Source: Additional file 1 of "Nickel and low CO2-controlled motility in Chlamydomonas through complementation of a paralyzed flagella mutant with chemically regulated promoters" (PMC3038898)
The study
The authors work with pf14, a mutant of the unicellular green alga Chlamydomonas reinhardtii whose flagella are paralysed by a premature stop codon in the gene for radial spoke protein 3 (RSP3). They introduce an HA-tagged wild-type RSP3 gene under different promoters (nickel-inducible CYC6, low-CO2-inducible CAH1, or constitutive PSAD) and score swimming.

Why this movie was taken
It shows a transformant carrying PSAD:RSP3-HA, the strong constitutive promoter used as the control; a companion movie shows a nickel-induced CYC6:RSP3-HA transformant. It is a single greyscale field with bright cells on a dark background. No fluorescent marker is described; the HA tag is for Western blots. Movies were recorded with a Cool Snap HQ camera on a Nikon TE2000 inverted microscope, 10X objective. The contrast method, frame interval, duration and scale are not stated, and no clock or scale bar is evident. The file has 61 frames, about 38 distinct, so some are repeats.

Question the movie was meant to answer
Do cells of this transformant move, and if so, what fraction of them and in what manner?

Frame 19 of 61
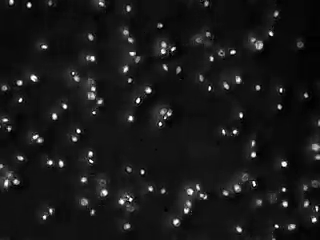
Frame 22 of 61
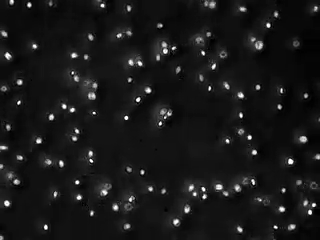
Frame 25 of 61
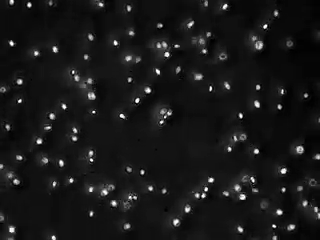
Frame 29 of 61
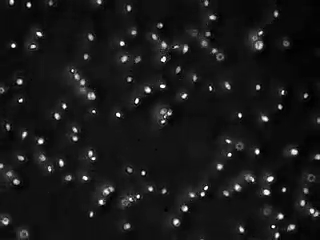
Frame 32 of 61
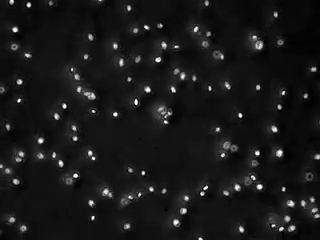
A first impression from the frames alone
Staircase track with a repeating rhythm, probably a helical swimming path. Seen: the cell alternates leftward and downward runs instead of making one bend. By eye it runs left near frames 19-22, 27-32 and 38-41 and mostly down in between, so the pattern repeats about every five or six distinct frames. Its image also changes between compact and ring-like. Established: wild-type Chlamydomonas rolls about its long axis and swims in a helix because its beat is not perfectly planar or symmetric. Inference: the bends that the notes read as separate steering events may be one helix seen in projection. A measurable helix would report the quality of rescue (beat symmetry, rolling rate) without resolving flagella. An unusually wide or slow helix could reveal incomplete spoke repair, but there is no wild-type movie to compare.

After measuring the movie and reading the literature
Rescued algae swim zigzag paths, perhaps corkscrew swimming
A green alga whose paralysed flagella had been repaired by a gene swims down a staircase of about three steps, and two of nine other measured swimmers zigzag with a similar rhythm, which may simply be this species' ordinary corkscrew swimming seen from above, although the expected in-step change of focus was not found.

Chlamydomonas swims by a breaststroke with two flagella and slowly rolls, so its path is normally a corkscrew. The first reader saw one rescued cell descend a staircase and suggested a corkscrew seen from above.

The tests that matter most did not support that reading. A corkscrew should bring the cell in and out of focus as it swings. In 0 of 10 long tracks did focus share the turning period. In the named cell focus has a period of 5 frames against 6 for heading, and their link is not significant (p = 0.12). The averaged turning spectrum beats shuffled turns but not a null that keeps turn persistence (p = 0.16). Rolling cannot be seen, and no wild type was filmed.

The staircase itself is real. After removing repeats (38 of 61 frames are distinct), one cell was followed for 23 distinct frames without a swap. It goes left and down in turn, three times. Heading is anticorrelated at three frames and correlated at six (-0.79, +0.75). The swing is about one body width, well above the jitter of resting cells. As a rhythm it is marginal: p below 0.01 against shuffled turns, 0.07 against persistent turning.

Two of nine other long tracks repeat at 6.5 and 7.0 frames under both nulls; six pass neither. The method recovers planted helices. These two cells, and what is known of the species, keep the helix as the most likely explanation, at about 55%, with irregular steering at 30%. This is an inference about a few cells, not about the transformant.

Timing is also inferred. Only the companion movie has a visible clock, about 0.143 s per distinct frame. If it applies, the rhythm is 1.0-1.2 per second, inside the published 1-2 Hz for rolling and below one reported mean of 1.67 Hz. The companion's single swimmer shows no staircase, too little to be a control.

The apparent radius-to-pitch ratio, 0.115 here and 0.083 in the median track, is larger than the published 0.03. But the swing exceeds shuffled turns in only 4 of 10 tracks, and not in this cell (p = 0.08). Incomplete spoke repair is therefore untested; I give it 6%.

The source paper's six figures and supplement score only swimming percentages, protein and copy number. Helical swimming is long established, so the likely result is ordinary.

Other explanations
1. Irregular or persistent steering that happens to alternate: about 30%. For: this cell fails the AR(1) null (p = 0.07), was picked for zigzagging, and 6 of 9 other tracks have no significant turn period; the averaged spectrum also fails AR(1); no shared defocus period. Against: tracks 44 and 77 at nearly the same period under both nulls.
2. Periodic steering to light, collisions or surface contact: about 12%. For: light direction and chamber depth are not given in the passages read, the field is crowded, and net headings of the 10 tracks lean one way (resultant 0.47), which with 10 tracks is not decisive. Against: several bends are in open surroundings. Not testable further here.
3. Tracking or frame artefact: about 3%. Repeats removed, identity continuous, swing several times centroid noise. Aliasing of a faster rhythm is possible, since sampling is about 7 per second if the companion's clock applies.
4. Wide, slow helix from incomplete spoke repair, a sub-case of the helix: about 7%. For: heading swing gives radius/pitch about 0.115 here and a median of 0.083 over 10 tracks, against about 2/60 = 0.03 (PMC7616094) and 5.9/95 = 0.06 in a model (PMC7617974). Against: shuffled turns already give 28 degrees against 41 measured here, and the swing exceeds them at p below 0.05 in only 4 of 10 tracks (23, 44, 51, 77; this cell p = 0.08); no wild type.

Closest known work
Nearest: PMC7617974 (Cortese and Wan; opened, passages read). Same: Chlamydomonas rolls at 1-2 Hz and swims left-handed helices; model pitch about 95 um, radius about 5.9 um. Differs: no RSP3 rescue. What is left as new is only a possible rhythm in an RSP3-HA rescue, not a new behaviour.
PMC7616094 (phototaxis; opened, passages read). Same: roll 1.67 +/- 0.35 Hz, helix radius about 2 um, pitch about 60 um. Differs: the swing measured here is wider relative to pitch.
PMC8789290 (ARMC2/PF27; opened, passages read). Same: partial spoke loss, pf14 RSP3-NG rescue, swimming speed. Differs: no helix measurement in the passages read.
PMC12760996 (RSP3 RII-domain mutant; opening only, checks, not opened). Same: altered RSP3 gives motility defects. Differs: no helix mentioned in the opening.

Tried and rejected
Defocus as proof of a helix: 0 of 10 tracks share the turning period, and resting cells' spot width also varies (sd up to 0.48). Population spectrum as proof: fails AR(1), so the earlier statement that it exceeds its null holds only for shuffled turns. Speed: period 7.25 frames, R2 0.54, no null run. Automatic tracking: about 10 usable long tracks, the rest broken by crowding; these are not a random sample. Track 68 bends in parallel with this cell at first but has no period. Fraction swimming not measured. No clock seen in sampled main-movie frames. Searches found no helix geometry for an RSP3 rescue in openly licensed titles and abstracts.

